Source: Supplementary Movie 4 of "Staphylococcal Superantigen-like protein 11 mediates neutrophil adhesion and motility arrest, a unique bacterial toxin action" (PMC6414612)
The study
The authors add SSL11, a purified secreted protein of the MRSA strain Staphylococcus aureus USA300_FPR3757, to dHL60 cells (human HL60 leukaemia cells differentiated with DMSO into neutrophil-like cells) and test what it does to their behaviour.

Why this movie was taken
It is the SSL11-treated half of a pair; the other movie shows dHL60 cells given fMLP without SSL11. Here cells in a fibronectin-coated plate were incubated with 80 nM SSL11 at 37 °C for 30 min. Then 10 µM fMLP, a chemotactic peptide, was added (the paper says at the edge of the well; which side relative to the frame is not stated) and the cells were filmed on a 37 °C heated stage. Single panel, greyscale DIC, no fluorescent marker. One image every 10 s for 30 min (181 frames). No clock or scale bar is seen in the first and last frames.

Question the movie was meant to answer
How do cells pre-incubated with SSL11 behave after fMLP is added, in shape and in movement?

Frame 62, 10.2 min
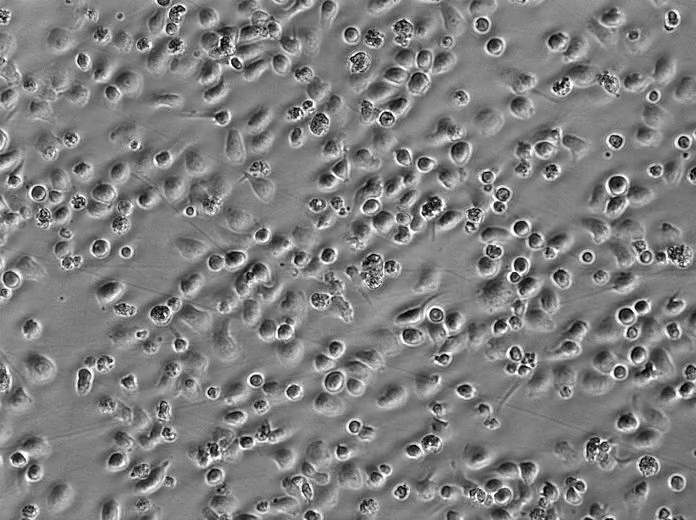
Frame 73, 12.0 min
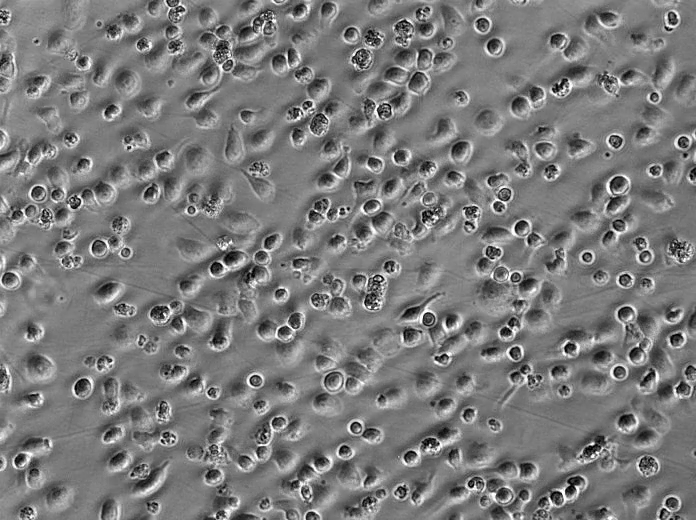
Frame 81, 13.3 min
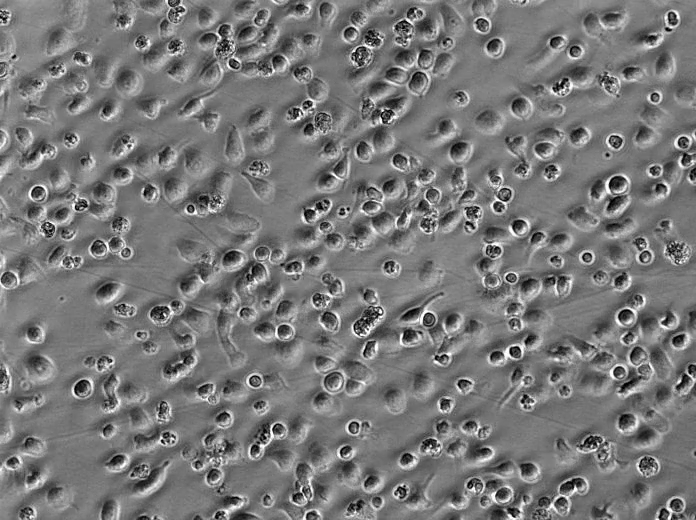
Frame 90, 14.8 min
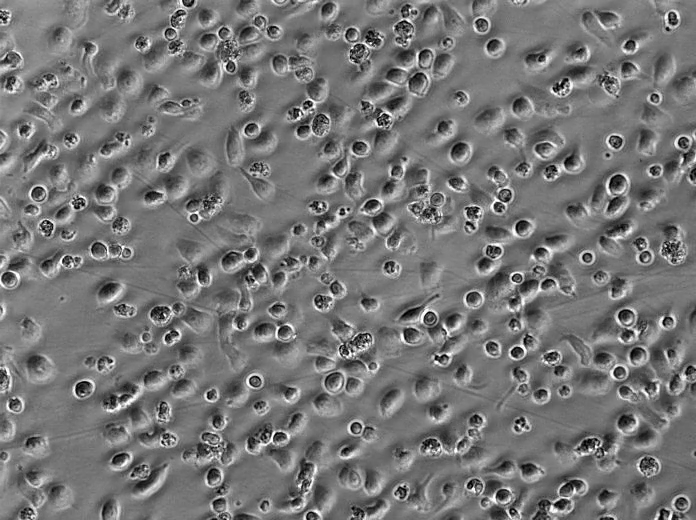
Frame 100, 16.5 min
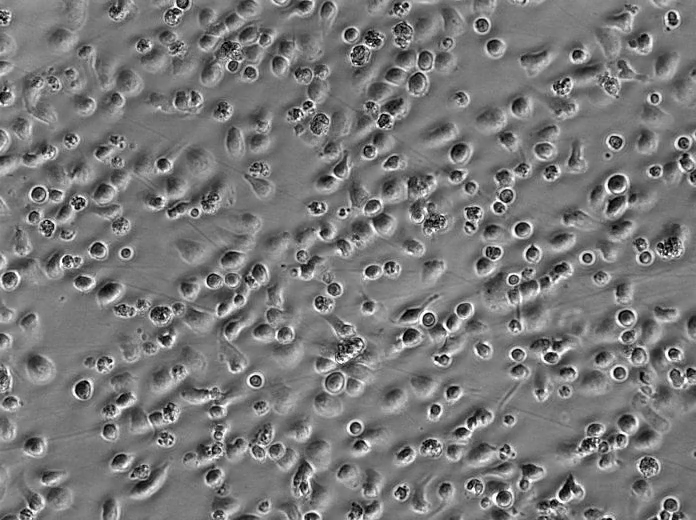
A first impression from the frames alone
A clover-shaped granular cell travels far and persistently without a visible front. Seen: between about 9.3 and 19.3 min one compact, lobed cell moves gradually over roughly seven cell diameters. Its path is smooth, it shows no fan or tail, and it then almost stops beside other cells. My notes treated knobbly granular cells as probably dying, and they describe crawlers as fast, brief regroupers. This cell fits neither. Established: leukocytes can move by blebs or weakly adhesive amoeboid motion. Inference: it may be a poorly adherent cell that escapes the tethering, with its lobes as blebs. It could also be a dying cell carried by flow.

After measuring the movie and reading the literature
Clover-shaped cell is probably drifting, not crawling
One lobed granular cell that seems to crawl across the dish settles out of the liquid early in the film and then moves stop and go in the same direction as most other moving granular objects in all four films, two of which have no attractant, so it is most likely carried passively.

What could not be shown comes first. No dye, flow tracer or inhibitor exists for this film, so neither death nor fluid flow is directly demonstrated. The clover's speed does not follow the average motion of its neighbours, eight bright floaters had no common direction, and a lobe-shape test failed to separate it from crawling cells.

The body itself is real and is one object. Frame by frame, the same lobed cluster leaves a group of cells above the straight tail, crosses the bare patch and halts beside another granular cell. It covers 129 px between frames 57 and 117, with no fan or tail seen. The path is stop-go, and after frame 130 it moves on again.

Its arrival is the strongest clue. In frame 12 it enters as a bright, out-of-focus body at the upper right, then takes shrinking steps of roughly 55, 31, 13 and 10 px per frame as it comes into focus. That is how a suspended particle settles. It keeps about the same heading afterwards.

Other granular bodies that move do likewise. With the clover removed, 34 of 40 straight-moving granular tracks in this film lie within 45 degrees of its heading, against 10 of 27 smooth-textured ones. In Movies 1 and 2, without fMLP, the granular counts are 39 of 50 and 39 of 42; in Movie 3, 58 of 72. Time reversal flips the direction and the stage moves about a pixel. Three limits apply. Tracks are fragments, so there are fewer objects than counts. Only 44 of 633 granular tracks here are straight movers; most sit still. In Movies 1-3 smooth movers lean the same way too, though less (41 of 76, 20 of 33, 67 of 121), so texture separates the two groups clearly only in this film.

The claim is therefore narrow: this one body is most likely carried passively, about 88%. Convection or tilt as the driver, and death of the cell, are inferred. Low viability of DMSO-differentiated HL-60 cells makes dying bodies expected, and known fast bleb migration fails on unconfined adhesive surfaces. The first reader's alternative, a dying cell carried by flow, fits best; escape from tethering by bleb motion is not supported.

The paper does not discuss such objects in the text searched, Figs 1-2 or Fig S5. Its control tracks in Fig 2 also point lower left, so passive drift deserves a check before direction is read as chemotaxis. That is inference only, and does not overturn the reported motility difference.

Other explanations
(1) Active bleb or weakly adhesive amoeboid motion: about 5%. For: long path, lobes, and a shape that does change outside frames 84-99. Against: arrives from suspension; shares the heading of 34 of 40 granular movers, and of 78 of 92 in the two movies without fMLP. (2) Hitch-hiking on a thin live cell: about 5% for the whole trip; flat cells lie beside it in frames 68-75, but the floor looks bare in frames 88-92. (3) Different cells linked: <2%, against the frame series. (4) Stage drift: excluded, about 1 px. (5) Chemotaxis to fMLP as the cause: about 1%; same heading without fMLP.

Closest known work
Nearest opened: PMC12416653 (opened in part): DMSO-differentiated HL-60 cells have the lowest viability and raised apoptosis, so loose dying bodies are expected; no motion is studied. PMC4328143 (opened in part): stable-bleb cells moved about 17 um/min under confinement but failed to migrate on unconfined adhesive 2D substrates; one polarised bleb, not a cluster. PMC6414612 (source, opened): does not mention it. PMC3444504 (opened, search for drift, convection, HL-60: no match). PMC4490561 (listing only): apoptotic monocytes form beaded bodies; similar lobed look, no drift. PMC7231302 (listing only): flow-free chemotaxis chambers. Left as new: no new biology; only the note that granular objects in this paper's four films share a drift direction.

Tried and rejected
Template tracker lost the object before about frame 75; eye-read positions used instead. Bright-floater tracking: 8 moving tracks here, no common direction, several with only two points, and mostly saturation in Movies 1-2. Whole-image blurred correlation: lower-left or downward in all movies but mixes crawlers and floaters; supportive only. Timing correlation with the ensemble: null. Fixed lobes as evidence against blebbing: withdrawn as a numerical argument, because smooth movers give similar correlations and the clover falls to 0.33-0.70 outside frames 85-93. Rotation of the clover before frame 84: matches too weak, 0.38-0.71. All tracks unsorted: bias present but weaker here (R 0.36). Texture split is imperfect: some granular picks in other movies are small round bodies or link errors.

